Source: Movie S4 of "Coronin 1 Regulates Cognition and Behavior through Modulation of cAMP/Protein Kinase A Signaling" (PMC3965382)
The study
The authors ask whether the WD-repeat protein coronin 1 has a role in brain function and in cAMP signalling, using coronin 1-deficient mice, neurons and cultured cells. Mel JuSo, a human melanoma line that lacks coronin 1, is compared with Mel JuSo cells made to express it.

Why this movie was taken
It is the control (no coronin 1) of a pair testing whether the F-actin cytoskeleton matters for the cAMP response. Cells carry ICUE3, an Epac1-based FRET reporter; cAMP binding lowers FRET and so raises the CFP/YFP ratio. Colour shows that ratio pixel by pixel (printed scale 0 to 3, blue low, through green, yellow and red, to white high). Cells were treated with latrunculin B, an F-actin depolymerising drug (4 µM, 30 min; label "LartB"). Isoproterenol, a β-adrenergic agonist (5 µM), is added at 25 s. Single panel, 63× oil objective; printed clock 0 to about 5 min 9 s, about 1 s per distinct frame. Scale bar 50 µm.

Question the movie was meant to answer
Does the CFP/YFP ratio change after isoproterenol in a latrunculin B-treated cell lacking coronin 1, and if so when, where and by how much?

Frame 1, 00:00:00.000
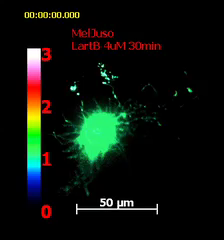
This Mel JuSo melanoma cell is at rest before agonist, with its actin cytoskeleton already under attack. Isoproterenol should engage β-adrenergic receptors, which act through Gs to make adenylyl cyclase convert ATP to cAMP; phosphodiesterases break cAMP down again. The cAMP activates protein kinase A and Epac, and here it also binds the Epac1-based ICUE3, separating its fluorophores and raising CFP/YFP. The experiment asks whether a cell without coronin 1, an actin-associated protein, makes a detectable cAMP response once F-actin is disrupted.

The cell body, about 24 by 28 µm, reads an almost perfectly uniform ratio of about 1.0, with no hot spot at the edge or interior. That leaves room for a rise on the 0 to 3 scale, but cytoplasm of varying thickness rarely looks so flat, so both fluorophores may be clipped in the body. The dimmer margin and processes, also near 1.0, are then the better place to watch for cAMP.

The cell has a compact body ringed by thin, branched and beaded processes, with scattered fragments beyond them. Latrunculin B sequesters actin monomers, so filaments are lost as they turn over; the cortex has probably retracted, leaving adherent strands behind, although no untreated view of this cell is shown.

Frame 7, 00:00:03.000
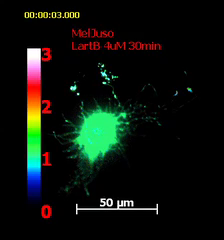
The cell stays at its pre-agonist cAMP baseline: with isoproterenol still about 22 s away, ICUE3 reads the same 1.0 or so across nearly all of the body and about 0.95 in the dim margin around it. Three seconds is too short to show how stable that is.

A few spots near the centre and along one side of the body, faint at the start, now read slightly lower, near 0.9. They are not a cAMP rise, which would push the ratio up. Because cAMP diffuses quickly, micrometre-sized dips are more likely places where organelles exclude the reporter or the signal is noisy than real pools of low cAMP.

The body outline and attached processes hold their shape, so latrunculin is causing no visible further collapse on this timescale. Two distant fragments now show high and low ratios side by side, probably from slight movement between the CFP and YFP exposures rather than local signalling.

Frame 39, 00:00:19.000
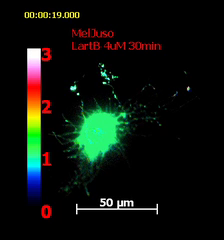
The cell holds its resting cAMP level through 19 s, about 6 s before isoproterenol: ICUE3 reads about 1.0 across the body and 0.95 to 0.97 in the dimmer margin, with no wave from the edge. The margin is the more useful witness, since the body's flatness may come from clipping, and its steadiness suggests that cAMP synthesis and breakdown are balanced and that latrunculin is not driving a progressive change on this timescale. It cannot show whether the drug shifted the level during the preceding 30 min.

The lower-ratio spots near the centre and along one side stay in the same places, which weakens my earlier suggestion of random noise. They more likely mark fixed structures, such as organelles or the nuclear region, or places where the two fluorophore signals differ optically.

The retained processes and body keep their overall arrangement, so the actin-depleted cell is mechanically stable here. Brief high and low ratios along thin processes and at the body's pointed end sit side by side, as expected from dim signal or slight movement rather than local cAMP production.

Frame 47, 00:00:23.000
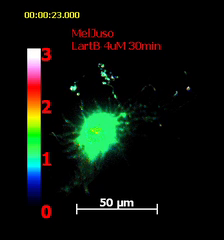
The cell shows its first ratio change, in the central region where the low spots sat: ICUE3 there climbs from about 0.9 to 1.0, through a few points near 1.4 at 22 s, to scattered points of roughly 1.4 to 1.6 at 23 s. The rest of the body stays flat at about 1.0, and the dim margin stays at about 1.0 overall.

At the same 23 s the thin processes abruptly blur, those most affected losing about a fifth of their contrast, while the body does not move sideways. That points to a change of focus, perhaps from fluid being added slightly before the stated 25 s. A β-adrenergic response that has already begun remains possible if the addition was early.

A centre-first rise is odd for receptors at the plasma membrane. Even in heart muscle cells, where cAMP diffusion is slow at about 32 µm²/s (PMC4872880), it would cross a cell this size within seconds, so a real rise should also reach the margin. A small optical shift that lowers YFP below its ceiling in one place explains a central change more simply.

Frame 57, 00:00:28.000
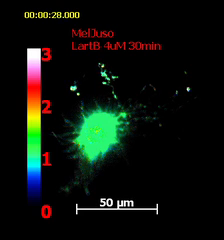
The cell has not mounted a clear isoproterenol response about 3 s after addition. The central rise recedes instead of growing: the raised ICUE3 points fall steadily in number from 23 s to a few by 28 s, reading about 1.4 to 1.5, while the body stays at about 1.0 and the margin at 0.95 to 1.0. The centre does not return to its old low spots, however, so something has shifted for longer than one frame.

The thin processes recover part of their sharpness at 24 to 25 s, then blur again by 28 s. A lasting focus shift around the addition therefore fits better than an early cAMP burst, which should not change the sharpness of distant processes. A few raised points near the lower flank flicker without spreading.

No increase at 3 s does not mean the receptors failed. In vascular smooth muscle cells carrying a related Epac1 sensor, a 15 s isoproterenol pulse gave its peak only at about 49 s (PMC3475707).

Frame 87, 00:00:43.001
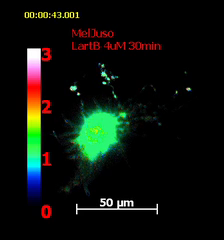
The cell's centre fills in while its margin gives no sign of a cAMP rise. Over the 15 s from 28 to 43 s, the raised ICUE3 ratio grows from a few points into a roughly round, patchy area about 10 µm across, extending toward the lower flank, mostly at about 1.4 to 1.6. The growth comes after agonist and is gradual, so weak cyclase output just ahead of phosphodiesterase breakdown could produce it.

The dim, unclipped margin argues against that reading: it stays at about 0.95 overall, with high ratios on one side and low ratios on another, as a small mismatch between CFP and YFP would give. A cAMP rise shared by the whole cell should lift it everywhere. The body's flat 1.0 may be clipped and is no witness either way.

The thin processes on one side lose about a third of their original contrast by 32 to 40 s and do not recover, so focus has shifted and stayed shifted. That makes a nucleus-sized optical change the likelier cause of the central patch. The body outline holds.

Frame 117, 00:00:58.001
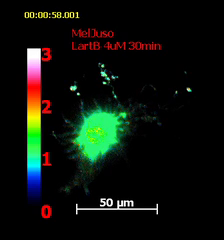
The cell's centre makes its clearest gain, about 27 to 33 s after isoproterenol, without a matching change at the margin. ICUE3 there weakens around 49 to 51 s, then the raised area more than doubles by 58 s, with most raised points at about 1.4 to 1.6, so that the patch is more evenly filled. On timing alone, cyclase could be running slightly ahead of phosphodiesterase breakdown. The earlier dip is too short and patchy to be read as cAMP oscillation.

The raised area fills a rounded region about 10 µm across and does not advance into the surrounding body, flat at about 1.0. The unclipped margin remains at about 0.95, so the gain is not shared across the cell. A fixed, nucleus-sized boundary fits reporter brightness that differs over the nucleus better than spreading cAMP.

The processes stay blurred after the shift that began at 23 s, and the detached fragments show no matching sustained increase. The body holds its shape, so no contraction accompanies the change.

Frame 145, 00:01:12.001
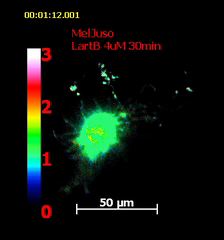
The cell's central change has levelled off about 47 s after isoproterenol. ICUE3 there reads about 1.4 to 1.6, but the raised area neither spreads nor clearly climbs after 60 s, and the surrounding body stays at about 1.0. The dim margin, at about 0.95, still reports no cell-wide cAMP rise, so there is little ground for reading this plateau as cyclase balanced by phosphodiesterases.

Within the centre, the higher ratios regroup into a band on one side and an arc along the patch's lower flank. The arc is strongest at about 68 to 70 s, near 1.65, and then eases, while the area between them reads much like the body. Diffusing cAMP could not easily hold such micrometre-scale arcs, so they more likely reflect uneven reporter brightness around the nucleus, or the focus change, than local signalling.

The body keeps its outline and the processes remain blurred but in place, so the actin-depleted cell shows no sign of contracting or collapsing.

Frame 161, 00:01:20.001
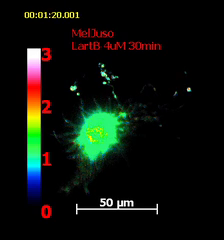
The cell keeps its central ratio change about 55 s after isoproterenol, still without a rise at the margin, so a cAMP response is not established. In the centre, ICUE3 strengthens along the lower arc by 74 to 76 s and keeps points near 1.65 through 80 s, while the opposite band stays around 1.4 to 1.5. The arc's easing at 72 s was therefore flicker rather than the start of a decline.

The band and arc now nearly enclose a core of lower ratio, still within the same nucleus-sized region. This ring could follow reporter-containing cytoplasm over or around the nucleus, though no nuclear label is available to confirm that. Low-ratio points lie right against the arc's outer edge, a pairing that suggests slight misalignment of CFP and YFP and makes a local cAMP source less convincing.

The surrounding body remains at about 1.0, where clipping may hide a change, and keeps its shape.

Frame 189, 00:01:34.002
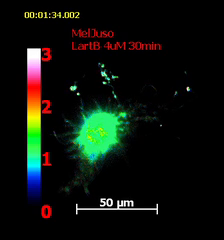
The cell shows no cAMP rise at its margin by about 69 s after isoproterenol, and its central change does not grow. ICUE3 in the centre still reads about 1.4 to 1.6, but the lower arc loses some of its strongest points while the opposite band persists. The raised area shrinks somewhat from 84 s within the same nucleus-sized region, too slight to call a fall in cAMP.

The clearer change is at the body's pointed end, where a patch about 3 µm wide falls from roughly 1.0 to about 0.7 to 0.9, starting near 87 s and deepening through 94 s. The same place dims by about a tenth, so less reporter signal is reaching the detector there. cAMP diffuses too fast for such a small open pocket to drop alone easily, so the tip is more likely thinning, pulling back slightly or shifting in focus. In an actin-depleted cell, weakened cortex could allow this, though the cause is a guess. If thinning brings the signal out of clipping, the body's flat 1.0 is an even poorer guide to its cAMP.

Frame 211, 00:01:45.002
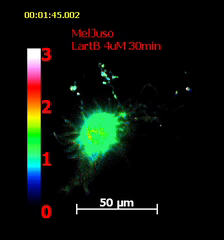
The cell shows no cAMP rise by about 80 s after isoproterenol: the margin reads just under 1.0 and the central patch is no larger. ICUE3 in the centre stays at about 1.4 to 1.6. The strongest points thin out on the side facing the retained processes and persist on the opposite flank, but this differs little from the frame-to-frame flicker and does not establish a decline.

At the pointed end, the low-ratio patch persists at roughly 0.75 to 0.9 and now spreads along the margin more than it deepens, while the tip stays slightly dimmer than before. The tip has probably settled into a thinner or slightly displaced shape, since a lasting pocket of low cAMP open to the cytoplasm remains unlikely. A distant arched process looks more even along its length but no brighter, so it has probably swayed or passed through focus. The body outline otherwise holds, so the actin-depleted cell is not visibly retracting further.

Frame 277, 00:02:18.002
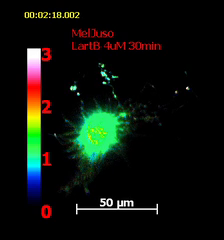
The cell neither builds a cAMP response nor returns to its starting pattern by about 113 s after isoproterenol. ICUE3 in the centre still reads about 1.4 to 1.6. Its C-shaped band and lower arc wax and wane over a few seconds, fading at about 120 to 124 s and returning by 127 s, so the thinning I noted at 105 s was flicker. The recurring pattern fits a fixed, nucleus-related difference in reporter brightness better than moving cAMP.

In other cells, receptor desensitization and PKA-stimulated phosphodiesterases often bring cAMP down over minutes; no such decline is evident in the centre. Steady turnover could sustain a small rise, but a lasting focus shift would look just as flat, and the dim margin, at about 1.0 against about 0.95 before agonist, has moved too little to support a cell-wide response.

The pointed end keeps its patch near 0.7 to 0.9, and the body and attached processes hold their positions, consistent with a mechanically settled, actin-depleted cell.

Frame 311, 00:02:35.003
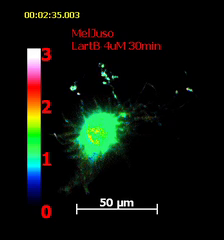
The cell's centre strengthens slightly about 130 s after isoproterenol, but the margin does not follow. ICUE3 in the centre stays at about 1.4 to 1.6 until 150 s, then the raised area grows by 152 to 155 s, with a few points along the C-shaped band and lower arc near 1.65. If cyclase output were edging ahead of phosphodiesterase breakdown, the unclipped margin should rise too; it stays at about 1.0, and patches here have brightened and faded before.

A focus shift or small movement is the stronger reading. Around 150 s a distant fragment changes from a compact spot to a short, elongated one, and the thin arched process becomes clearer by 155 s. The loosely held remnants may also be swaying, so their changed ratios say little about cAMP.

The surrounding body stays at about 1.0, the pointed end keeps its low-ratio patch, and the actin-depleted cell neither contracts nor spreads.

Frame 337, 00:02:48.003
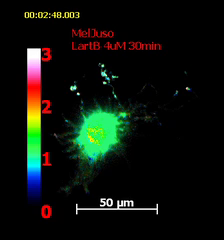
The cell still shows no cell-wide cAMP rise about 143 s after isoproterenol, and the small central gain at 155 s has not spread. ICUE3 reaches its highest sustained central values here, about 1.7 to 1.8, in the arc on one flank of the centre. These points cluster more tightly by 168 s, while the opposite side stays at 1.4 to 1.5 and, if anything, thins. Added cAMP should raise the whole nucleus-sized region and the margin together, so this one-sided gain, with low-ratio points still against the arc's outer edge, fits a slight shift of the nucleus or focus better than renewed cyclase output.

At the pointed end, the low-ratio patch shrinks to a deeper spot near 0.6 by 166 to 168 s, while the cytoplasm just inside returns to about 1.0. The tip has probably shifted or changed thickness again rather than altered its cAMP. A distant fragment stays elongated over the same seconds, so movement or refocusing remains likely. The rest of the body holds its shape.

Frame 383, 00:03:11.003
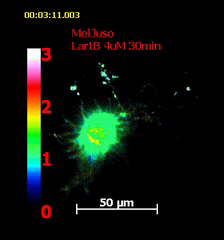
The cell still makes no cell-wide cAMP rise by about 166 s after isoproterenol: the margin stays at about 1.0, and ICUE3 in the centre keeps to the same nucleus-sized region. The raised area is at its fullest at about 180 s. From then the lower arc becomes more continuous and runs further along the lower flank, while its strongest points ease slightly, from near 1.8 to about 1.6 to 1.7. The opposite band persists around a lower-ratio core. This is ratio shifting within a fixed outline rather than cAMP spreading, and a small movement of the nucleus or focus could produce it.

At the pointed end, the low-ratio patch widens again, mostly at 0.65 to 0.9, so the shrinkage I noted at 168 s was temporary. The bright, flat zone of the body now ends about 1 µm farther inside the tip. The tip is probably thinning or drawing in a little, perhaps because actin loss has weakened its cortex; a stable local cAMP deficit there remains unlikely. The rest of the body holds its shape and ratio.

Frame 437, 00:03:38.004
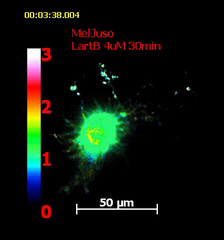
The cell still makes no cell-wide cAMP rise about 193 s after isoproterenol, and its small central signal neither grows nor falls back to baseline. ICUE3 in the nucleus-sized region fills in slightly around 196 s, then thins on the side facing the retained processes. By 214 to 218 s the stronger points, about 1.6 to 1.7, run further up the opposite flank, so the patch's centre moves about 1.5 µm that way while its total area hardly changes. One side gaining as the other thins is redistribution, so a small shift of the nucleus, cytoplasm or focus explains it better than a change in cyclase or phosphodiesterase activity. The margin remains at about 1.0, leaving little room for a hidden rise under the flat, probably clipped body.

At the pointed end, the low-ratio patch persists at about 0.6 to 0.9 and breaks into a more ragged strip reaching slightly further inward. The tip is probably still thinning slowly, perhaps through its weakened cortex; the rest of the actin-depleted body holds its shape.

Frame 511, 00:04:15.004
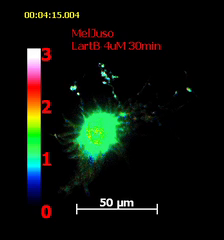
The cell's small central signal eases between about 205 and 230 s after isoproterenol, without ever having become a cell-wide cAMP rise. ICUE3's strongest points, near 1.65 along one flank until about 232 s, weaken from 236 s, and after 244 s the raised area shrinks to roughly half by 256 s, with most of what remains at about 1.4 to 1.5. The opposite side fills in relative to the flank, leaving a more even ring around a lower-ratio core.

Phosphodiesterases overtaking cyclase could do this, but the margin does not fall with the centre; it stays at about 1.0. One flank fading while the ring evens out, as a distant fragment elongates again by 249 to 255 s, fits a small focus or nuclear shift better. The surrounding body stays at about 1.0, where clipping may hide a change too.

At the pointed end, the low-ratio patch persists with its deepest points near 0.5 and is no smaller than before, so the tip has not recovered; the rest of the actin-depleted body holds its shape.

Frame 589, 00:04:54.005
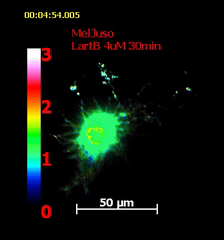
The cell still makes no cell-wide cAMP rise about 269 s after isoproterenol, and its central signal has not decayed. ICUE3's raised points stay sparse until about 268 s, regroup from 272 to 274 s, and by 281 to 294 s form a clear open ring at roughly 1.5 to 1.6, while the core and one side of the ring read closer to the body. The easing I noted at 255 s was therefore fluctuation, not phosphodiesterases overtaking cyclase.

Freely diffusing cAMP would not readily hold such a ring against a lower core. A perinuclear difference in reporter brightness, or a slight nuclear or focus shift, explains it better, since the outline has stayed nucleus-sized throughout. The flat body, at about 1.0, may be clipped, but the unclipped margin has also stayed at about 1.0, so any hidden rise must be very small.

The pointed end keeps its low-ratio patch, with another small low spot along the margin, probably from thin cytoplasm there. The actin-depleted body otherwise holds its shape.

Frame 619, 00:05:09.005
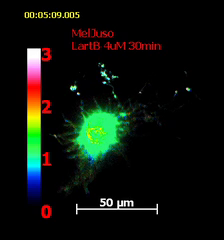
The cell ends the recording, 284 s after isoproterenol, without a cell-wide cAMP response. ICUE3 still reads about 1.4 to 1.6 in the nucleus-sized centre; over these 15 s the ring's stronger points only regroup, extending inward by 306 s and then along its upper side and one flank. The surrounding body stays at about 1.0, and the pointed end keeps its low-ratio patch.

Over the whole movie, only the centre rose clearly: scattered points appeared at 22 to 23 s, just before the stated addition and as the thin processes blurred, filled in by about 60 s and then fluctuated without a lasting decline. The dim, unclipped margin moved only from about 0.95 to 1.0. A substantial cAMP rise hidden by clipping in the body is therefore unlikely, because the margin shares its cytoplasm and should have followed; a lasting nuclear or focus shift fits the centre's timing and confinement better. This cell alone cannot show why it responds so little: weak receptor coupling, low cyclase output and strong phosphodiesterase activity all remain open, and direct cyclase activation with forskolin would help to separate them.

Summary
In this system, isoproterenol activates β-adrenergic receptors, Gs drives adenylyl cyclase to make cAMP, and phosphodiesterases degrade it. ICUE3 binds cAMP and raises CFP/YFP. Here a Mel JuSo cell without coronin 1, treated with latrunculin B to deplete F-actin, keeps a compact body with thin retained processes. Most of the body reads a flat 1.0 or so from 0 s to 309 s, probably because both fluorophores are clipped there, and the dim, unclipped margin moves only from about 0.95 to 1.0. No cell-wide cAMP rise follows. Only a nucleus-sized centre, about 10 µm across, climbs clearly: from 0.9 to 1.0 its first raised points appear at 22 to 23 s, just before the stated addition at 25 s, and it fills in to about 1.4 to 1.6 by 58 to 60 s. It then regroups into bands, arcs and a ring, with a peak near 1.8 at 164 to 168 s, and does not return to baseline. The thin processes blur at 23 s and mostly stay less sharp, so focus shifted as the centre began to change. From about 87 s the pointed end develops a lasting low-ratio patch. The actin-depleted body neither contracts nor spreads markedly.

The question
The movie answers largely in the negative: this cell shows no clear cAMP response to isoproterenol. Its margin gains about 0.05 in nearly five minutes. In the paper's matching movie of a latrunculin-treated cell expressing coronin 1, the body starts equally flat, but the margin begins to climb within about 5 s of addition, passes 1.4 by about 95 s and ends near 1.5, while the centre reaches about 1.75. A response therefore shows even when the body is clipped. The coronin 1-free cell without latrunculin rises modestly, from about 1.0 to 1.2 by 35 s and 1.4 by 5 min, although it starts drifting up before 25 s.

What does change here is local: raised points in the centre gain roughly 0.4 to 0.6, with a peak gain of about 0.8 (compare 0, 23, 58 and 168 s). That change begins with a focus shift and stays within a fixed outline, so it is not established as cAMP. The comparison fits coronin 1 supporting the cAMP response even when F-actin is disrupted, but each movie shows one cell, and none here reports how much F-actin was lost.

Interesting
First, the centre settles into a ring around a lower-ratio core (191, 294 and 309 s). It could mark perinuclear cytoplasm reporting a small cAMP rise, but a brightness or focus effect is more likely, given the blur at 23 s and the quiet margin; confidence in a cAMP source is low. A nuclear dye, unclipped CFP and YFP traces, and a cAMP-insensitive ICUE3 mutant would test it.

Second, the pointed end drops to about 0.5 to 0.9 from 87 s, dims by about a tenth and stays low, as the bright body edge there draws in by about 1 µm. Local thinning or slight retraction of an actin-poor cortex is my guess, with moderate confidence that it is not a stable cAMP deficit. A volume dye with z-stacks, and a vehicle addition, would separate these.

Third, branched, beaded processes persist despite latrunculin. They may be adherent retraction fibres, or extensions supported by microtubules or leftover actin; confidence is moderate for the first, low for the others. Imaging before and during treatment, F-actin and tubulin staining, and nocodazole would distinguish them.

